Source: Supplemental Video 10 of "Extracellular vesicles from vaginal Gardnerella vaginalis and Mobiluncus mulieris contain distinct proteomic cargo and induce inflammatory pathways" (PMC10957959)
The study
The authors isolate extracellular vesicles (bEVs) from cultures of three vaginal bacteria (Lactobacillus crispatus, Gardnerella vaginalis, Mobiluncus mulieris), label them, and test how cultured human cervical and vaginal epithelial cells and immune cells respond to them.

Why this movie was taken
It is the control of the live-imaging series. Human endocervical epithelial cells (line End1/E6E7) were stained with a Cytopainter cell dye (green), then given a preparation made from NYC culture medium without bacteria, processed like the bEV isolates and stained with rhodamine B isothiocyanate (red). Single-panel live confocal view on a glass-bottom dish, stated to cover 30 min to 1 h of exposure. The methods say one image per minute for 30 min, but the file has 46 frames, so the exact frame interval is uncertain. No clock or scale bar is visible in the two frames checked.

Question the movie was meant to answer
In the absence of bacterial vesicles, is any red signal seen on or in the cells, where is it, and does it or the cells change over time?

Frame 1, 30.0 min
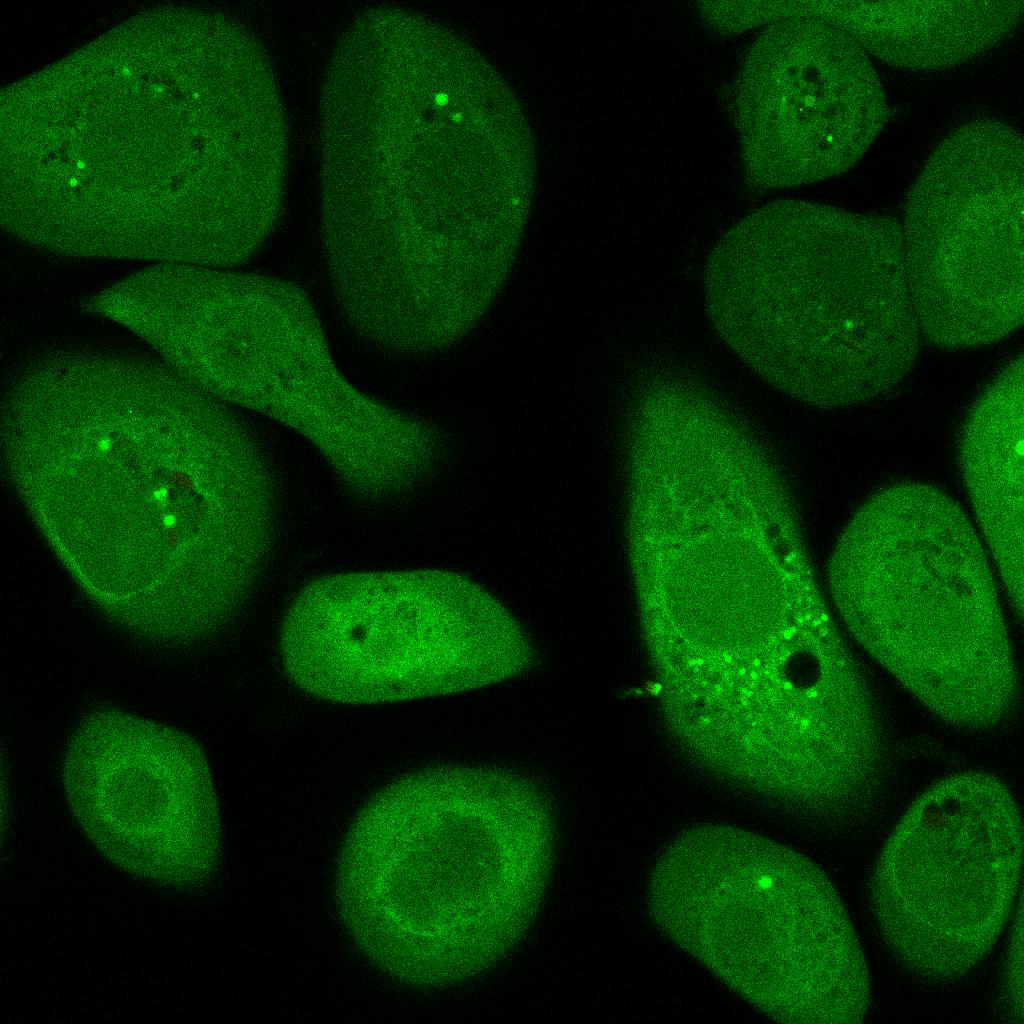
These human endocervical cells come from the single-layered epithelium that lines the cervical canal, where it secretes mucus and senses microbes. Like most epithelia, they continually take up fluid and membrane by endocytosis and sort it through endosomes to lysosomes near the nucleus. Bacterial vesicles could enter by such routes, so this control asks what rhodamine signal appears when the cells receive only processed, dyed medium: free dye, or medium particles that bind it, might also be internalised.

After about 30 min of exposure, the cells look intact, their bright bodies lying singly or in loose contact rather than as a sealed sheet. Cytopainter fills the cytoplasm and, often more weakly, the nucleus; brighter rims around many nuclei probably mark nuclear envelope and adjoining ER. Dye-excluding compartments, probably vacuoles, endosomes or lipid droplets, cluster beside several nuclei, along with Cytopainter-rich puncta that may be lysosomes. One elongated cell holds dozens of these puncta and a large vacuole, perhaps reflecting stress or active degradation.

Rhodamine is sparse. Faint patches lie in the perinuclear clusters of two cells, a weaker trace sits beside the puncta of a cell at the upper right, and a Cytopainter-rich clump with a thin outward strand is labelled at the edge of the elongated cell. No cell has a general surface coating. The perinuclear patches exceed the even Cytopainter bleed-through seen over whole cells, so they fit limited endocytic uptake of dye, but autofluorescent lysosomal material could look the same, and one frame cannot separate them.

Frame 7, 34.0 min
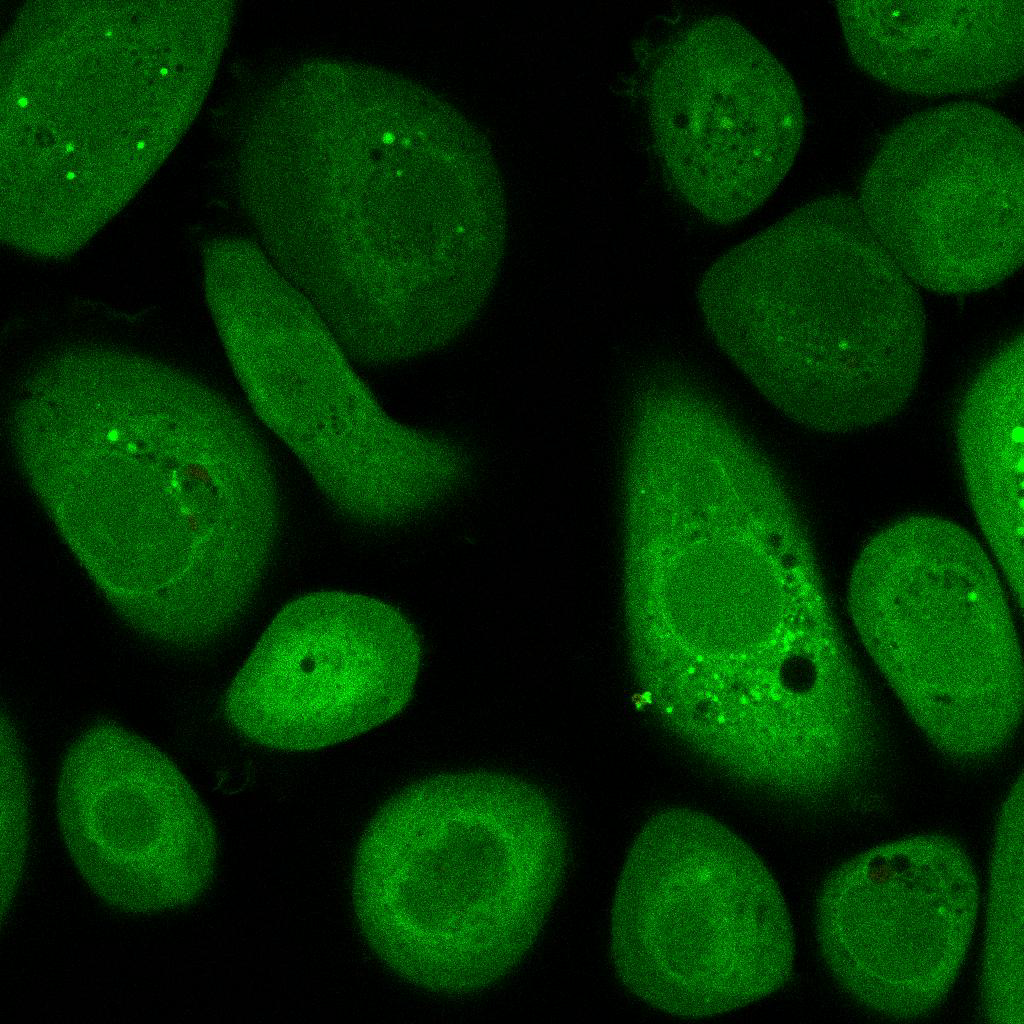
These endocervical cells are alive and motile: several crawl and reshape within minutes while the rhodamine signal stays sparse. The small cell in the central gap advances steadily, its pointed rear drawing in as its body becomes more compact. Faint, wavy folds appear ahead of it, and similar ones fringe the advancing side of the small cell near the top. These are probably ruffles of thin lamellipodia, pushed out by actin polymerisation while actomyosin contraction pulls in the rear. The slender cell withdraws its tapered end from between shifting neighbours, whereas the puncta-rich cell hardly moves.

Such thin lamellae hold little Cytopainter, so the cells probably spread, and may touch, farther than their bright bodies suggest.

Rhodamine remains in the same two perinuclear compartment clusters, travelling with their cells without clear growth, which favours material already stored there over rapid ongoing uptake. The clump at the puncta-rich cell's edge carries about as much rhodamine as the left cell's cluster, and the thin strand running out from it is gone within about two and a half minutes. It is possibly adherent material or a membrane remnant reeled in by the cell.

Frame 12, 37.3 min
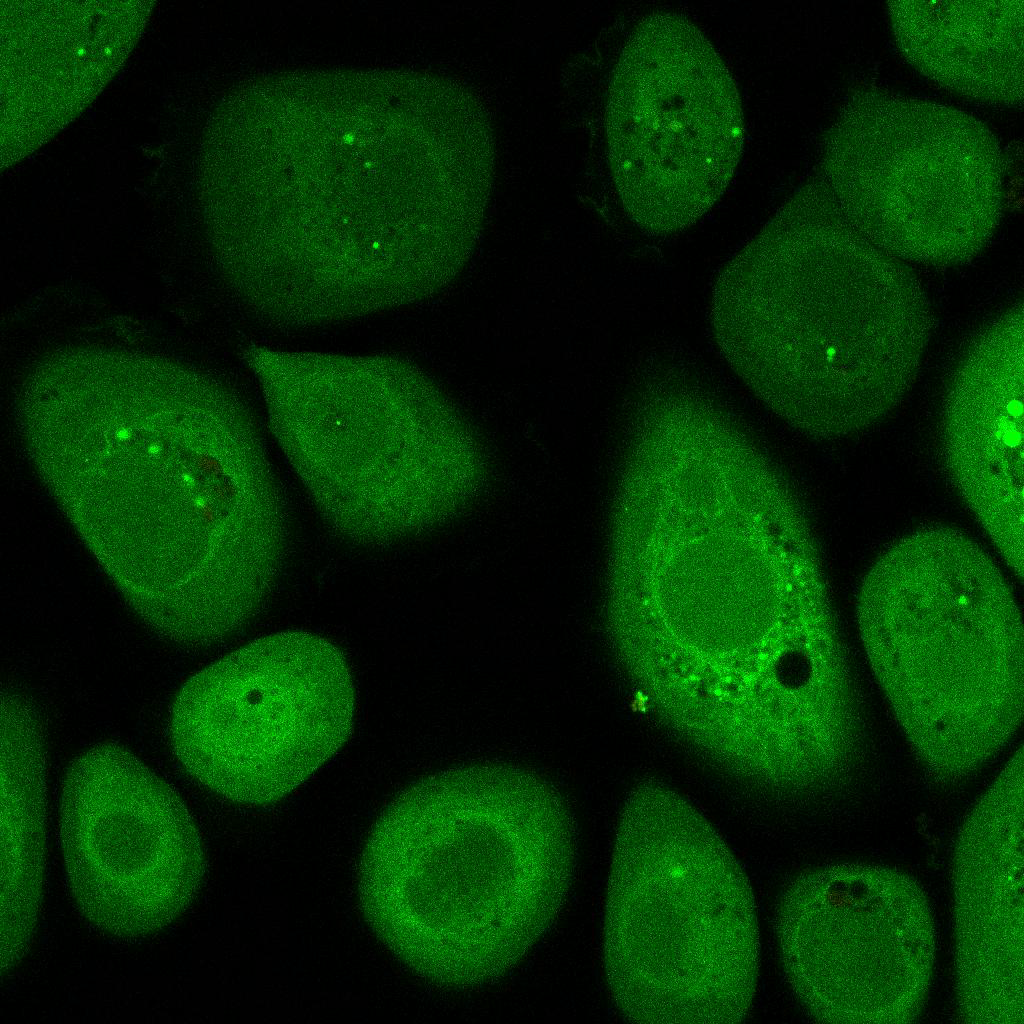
The slender endocervical cell completes a crawling step by releasing its rear. For about two minutes its trailing end stays anchored while thinning to a long taper. Within about a minute it then lets go and recoils, with a small knob at its tip at first, leaving a compact, pear-shaped cell. The opposite end hardly advances, so this is mainly retraction: probably actomyosin tension built up against the rear adhesions until they yielded. The central small cell instead glides steadily, carrying its vacuole along, while the small cell near the top also advances behind ruffles. Contact between the two upper cells persists, but other neighbours separate, consistent with loosely coupled cells.

The puncta-rich cell stays put, its vesicles shifting around the nucleus.

Inside cells, rhodamine is still confined mainly to the two perinuclear compartment clusters, without clear gain as their cells move. The labelled clump, as bright as either cluster, stays fixed as the adjacent cell body draws slightly away, supporting material stuck outside it. Vigorous motility is therefore not accompanied here by visible rhodamine accumulation.

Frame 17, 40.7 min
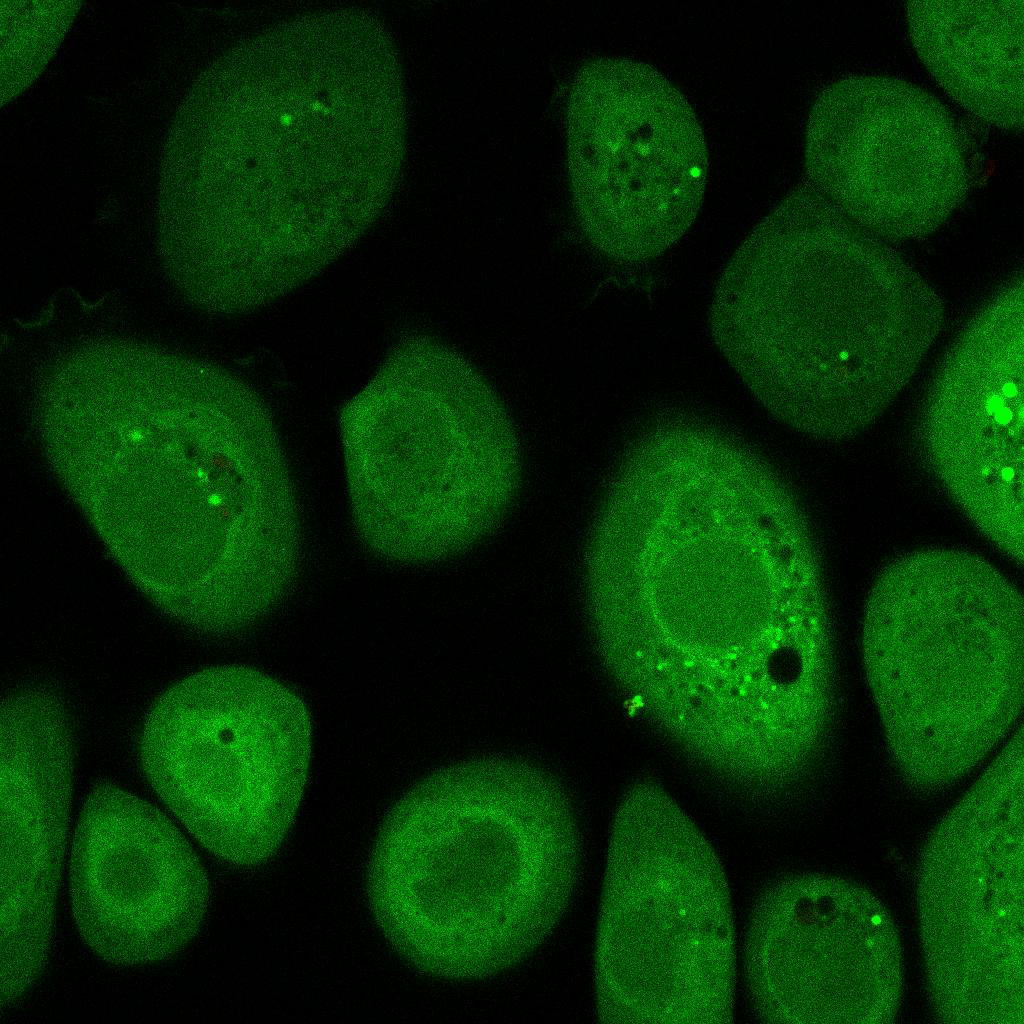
The crawling endocervical cells now steer and make new contacts. The small vacuole-bearing cell rounds its leading side and closes on its lower neighbour, their facing edges flattening until only a narrow cleft remains. Whether adhesion follows cannot be judged yet. The formerly slender cell absorbs its rear stub within about a minute, then bulges to one side of that stub, suggesting that cortical tension and protrusion are being redistributed. Near the top, the small cell's ruffles shift from one flank toward its lower end as it moves that way, probably because local actin assembly has been redirected. The puncta-rich cell, previously nearly stationary, now draws in its tapered end and broadens.

Rhodamine persists in both perinuclear clusters without clear gain. Faint traces also mark material at the edge of the upper-right cell and dark compartments in its contacting partner; the latter could have moved into the optical section, so they do not establish new uptake. The labelled clump by the puncta-rich cell remains essentially fixed.

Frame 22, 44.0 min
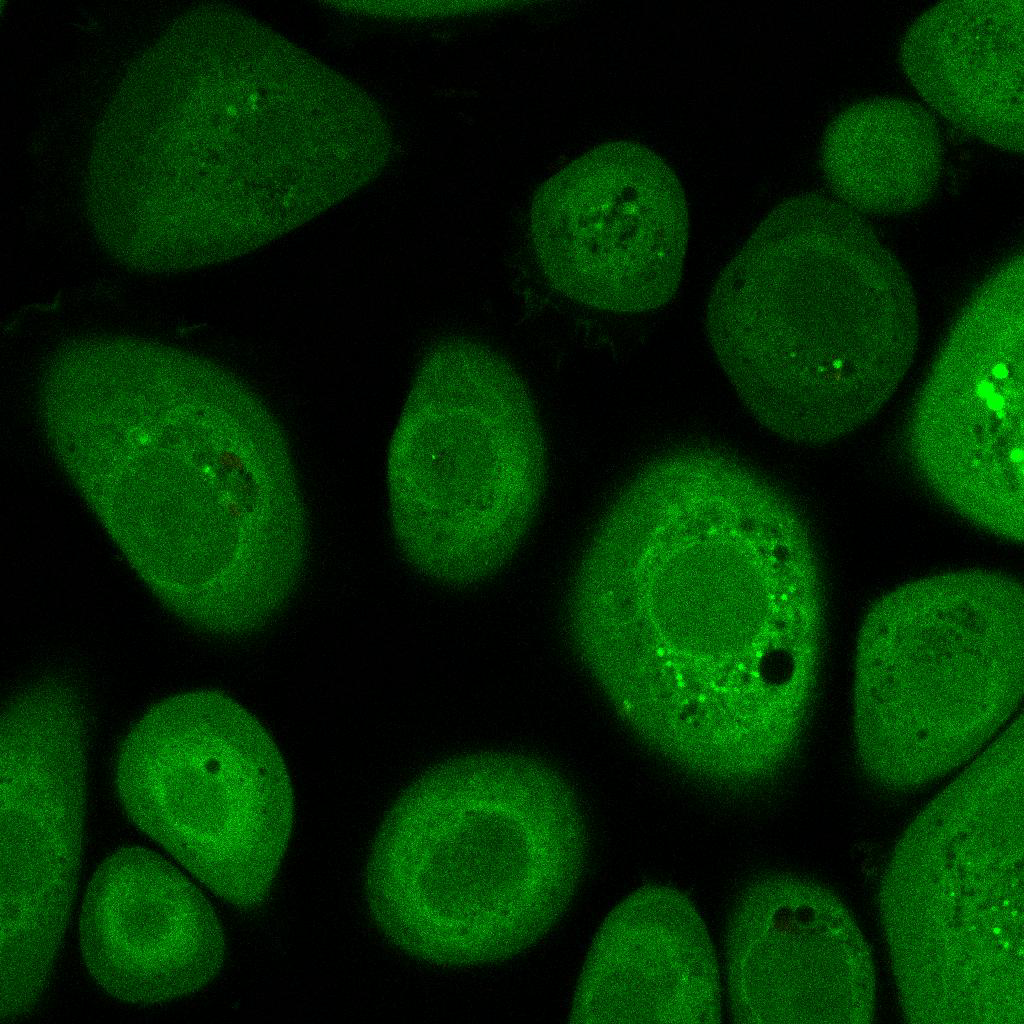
The endocervical cells now polarise and pull in their rears. The large cell at the upper left turns from an oval into a wedge, its broad side advancing as the opposite end tapers. A cell at the lower edge steadily withdraws its pointed end, which blunts within about a minute, probably through actomyosin contraction and adhesion release. Near the top, the small cell keeps moving behind ruffles. The vacuole-bearing cell and its lower neighbour shift together; it extends along the neighbour's flank, but their narrow cleft persists, suggesting crowding or deflection rather than a sealed junction.

The upper-right cell, which had a clear nucleus and its own boundary, becomes a small disc without a visible nuclear outline, its area in the section nearly halving. It may be rounding up, but a section through its cap would look the same.

Rhodamine persists in the left cell's perinuclear cluster and as a faint trace in the upper-right cell's partner. In the lower vacuolated cell it weakens until barely above the cell's background, although its vacuoles stay in view; bleaching or a small focal shift could explain that. The adherent clump fades as the puncta-rich cell broadens toward it; a focal shift or displacement is as plausible as engulfment.

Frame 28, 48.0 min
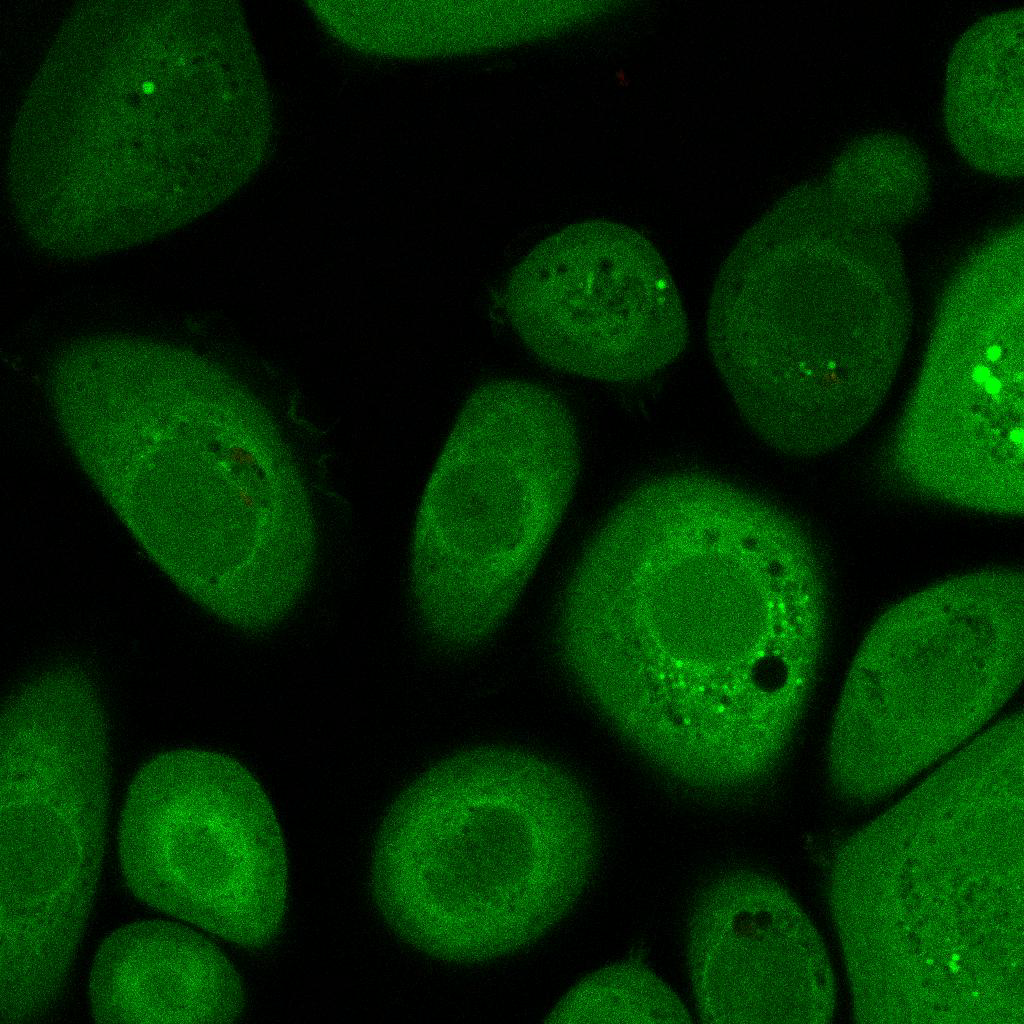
The endocervical cells keep migrating. The large upper-left cell completes its polarised step: the broad front advances steadily while the pointed rear shortens and blunts, probably through adhesion release and contraction. The rhodamine-bearing cell below it puts out changing ruffles on one flank but barely moves, so protrusion alone does not carry it forward. The small top cell's ruffles swing toward its left flank as it nears the slender cell, which elongates and tilts.

The disc-like cell leaves its corner neighbour and its outline merges with its partner's. One cell may be sliding over the other; the lost boundary does not establish fusion. The lower pair still moves together, but its vacuole disappears within about a minute, probably by leaving the optical section.

Rhodamine stays faint in the left cell's perinuclear cluster and barely detectable in the lower cell's. In the partner it brightens, reaching about twice its recent level in the last minute or so, in a dark compartment beside the puncta. Delivery of dye into that compartment is possible, but the nearby puncta also change, so it may have moved into the section. A tiny rhodamine speck appears late in cell-free space and shifts position, suggesting a drifting dye aggregate or medium particle rather than uptake.

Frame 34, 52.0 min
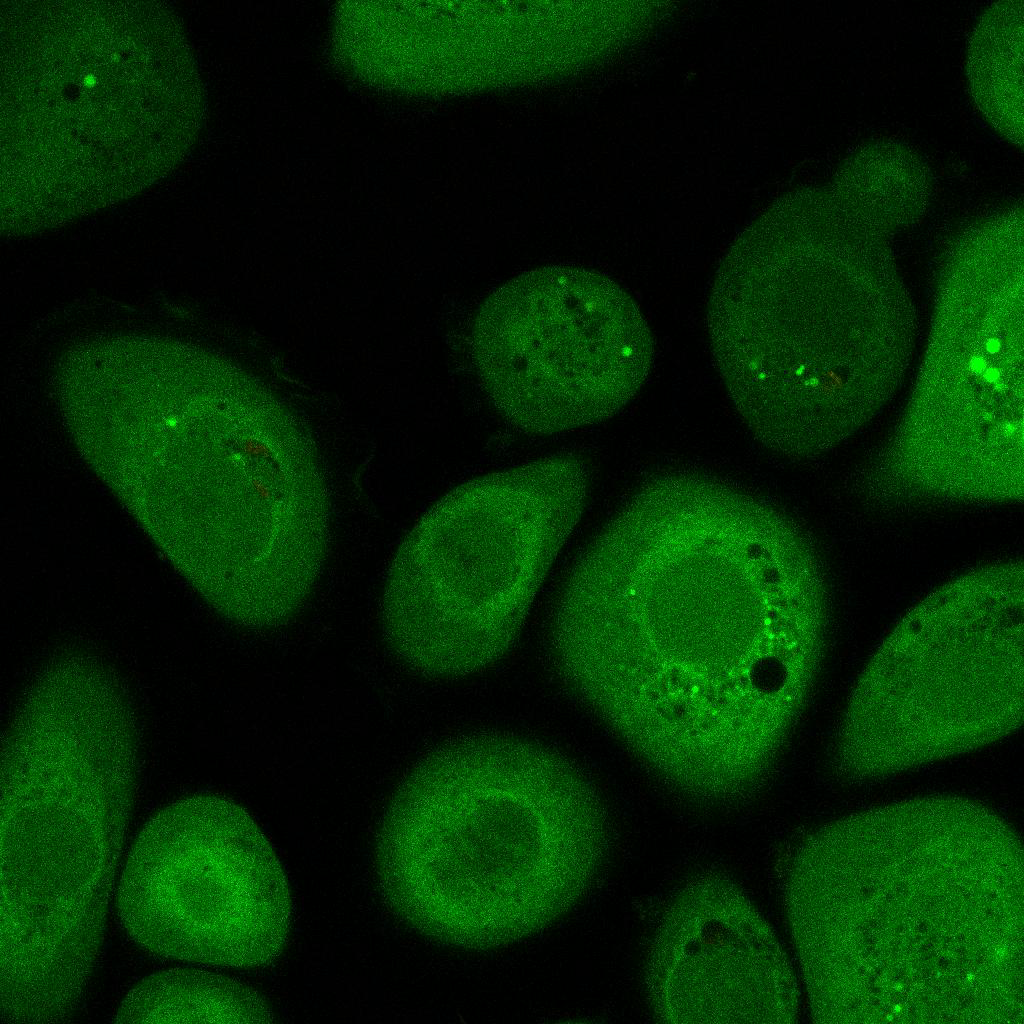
The slender endocervical cell re-polarises as the small top cell approaches. Over about four minutes its blunt upper end narrows to a taper while its body broadens and moves away, making it a teardrop. The approaching cell follows, but their bright bodies never meet. The taper is probably a lagging, adherent rear under actomyosin tension. Contact between unseen lamellae could have triggered the turn, but so could spontaneous steering.

The left cell raises long ruffles that change or vanish between successive frames, yet it shifts little, so its protrusions are short-lived and poorly converted into movement. At the lower right, the large cell pulls off its upper neighbour, opening their cleft into a wide gap as its opposite flank advances: another weak contact.

Rhodamine is steady in the left cell's perinuclear cluster, but in the partner it climbs to more than twice its level at 41–44 min, always in one dark compartment among the puncta. More Cytopainter-rich puncta appear around it at the same time, so either that cell's endosome–lysosome cluster is gathering and filling, or more of it has entered the optical section. The cell-free speck is gone, as expected of drifting material. No other cell gains label, so this is not general accumulation.

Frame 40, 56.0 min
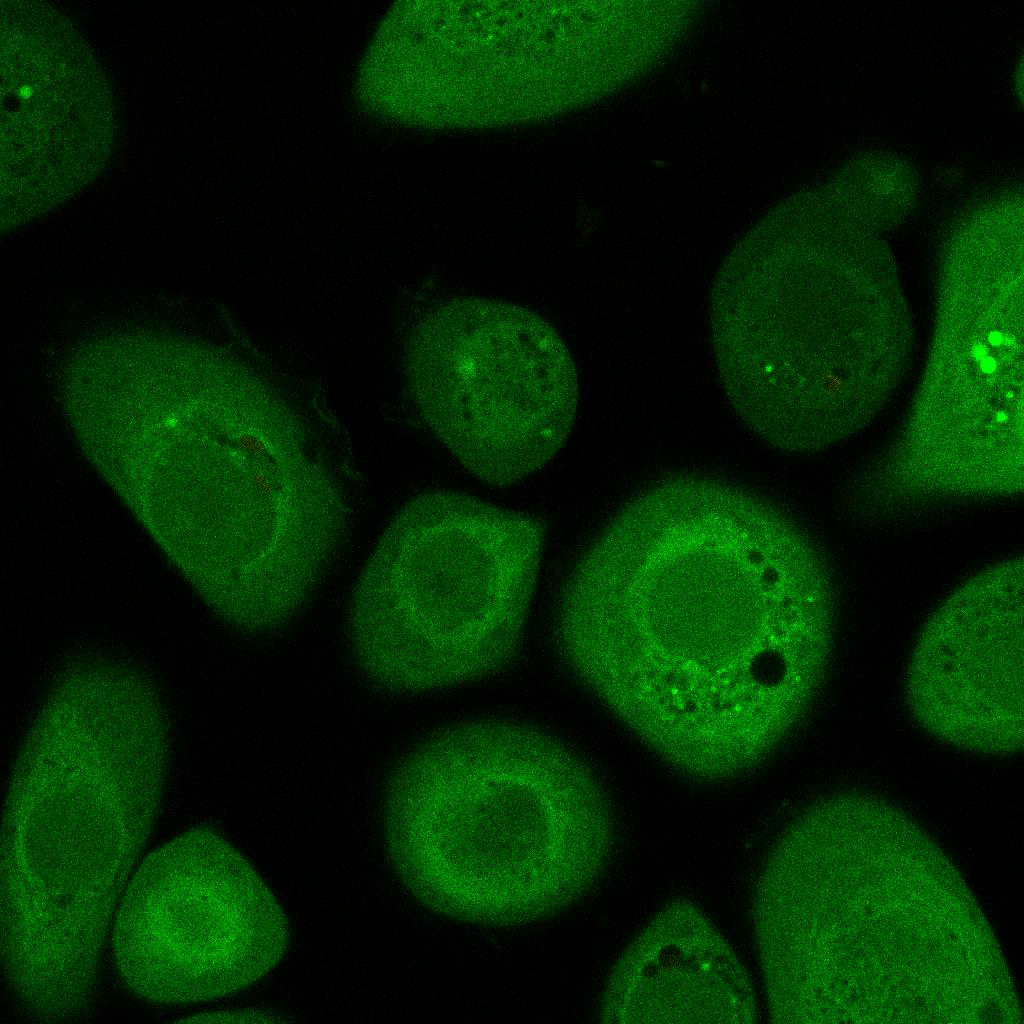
Rear release now dominates, with several endocervical cells completing or setting up crawling steps. At the right edge, the cell beside the puncta-rich cell shortens and blunts its tapered end within about two minutes, then moves away as a rounded body. The slender cell keeps its taper for about two minutes, then draws it into a blunt corner while its body edges away. That supports the reading of a lagging, adhesive rear, probably pulled in by actomyosin. The small top cell still follows without meeting it; its ruffles lie on the far flank while its near end sharpens, so it may be re-polarising away. The large lower-right cell narrows as one side advances and the other withdraws.

The disc beside the upper-right partner looks joined to it by a broad neck, but it descends without a break from the neighbour that earlier had its own nucleus and boundary. It is therefore probably the remaining section of that cell, overlapping the partner as one slides over the other or as the disc cell rounds and lifts. It is probably not a lobe of the partner.

Rhodamine remains in the left cell, partner and lower vacuolated cell, always at internal compartments and faintest in the lower. The partner's stays at its raised level without climbing further, even as other cells remodel vigorously.

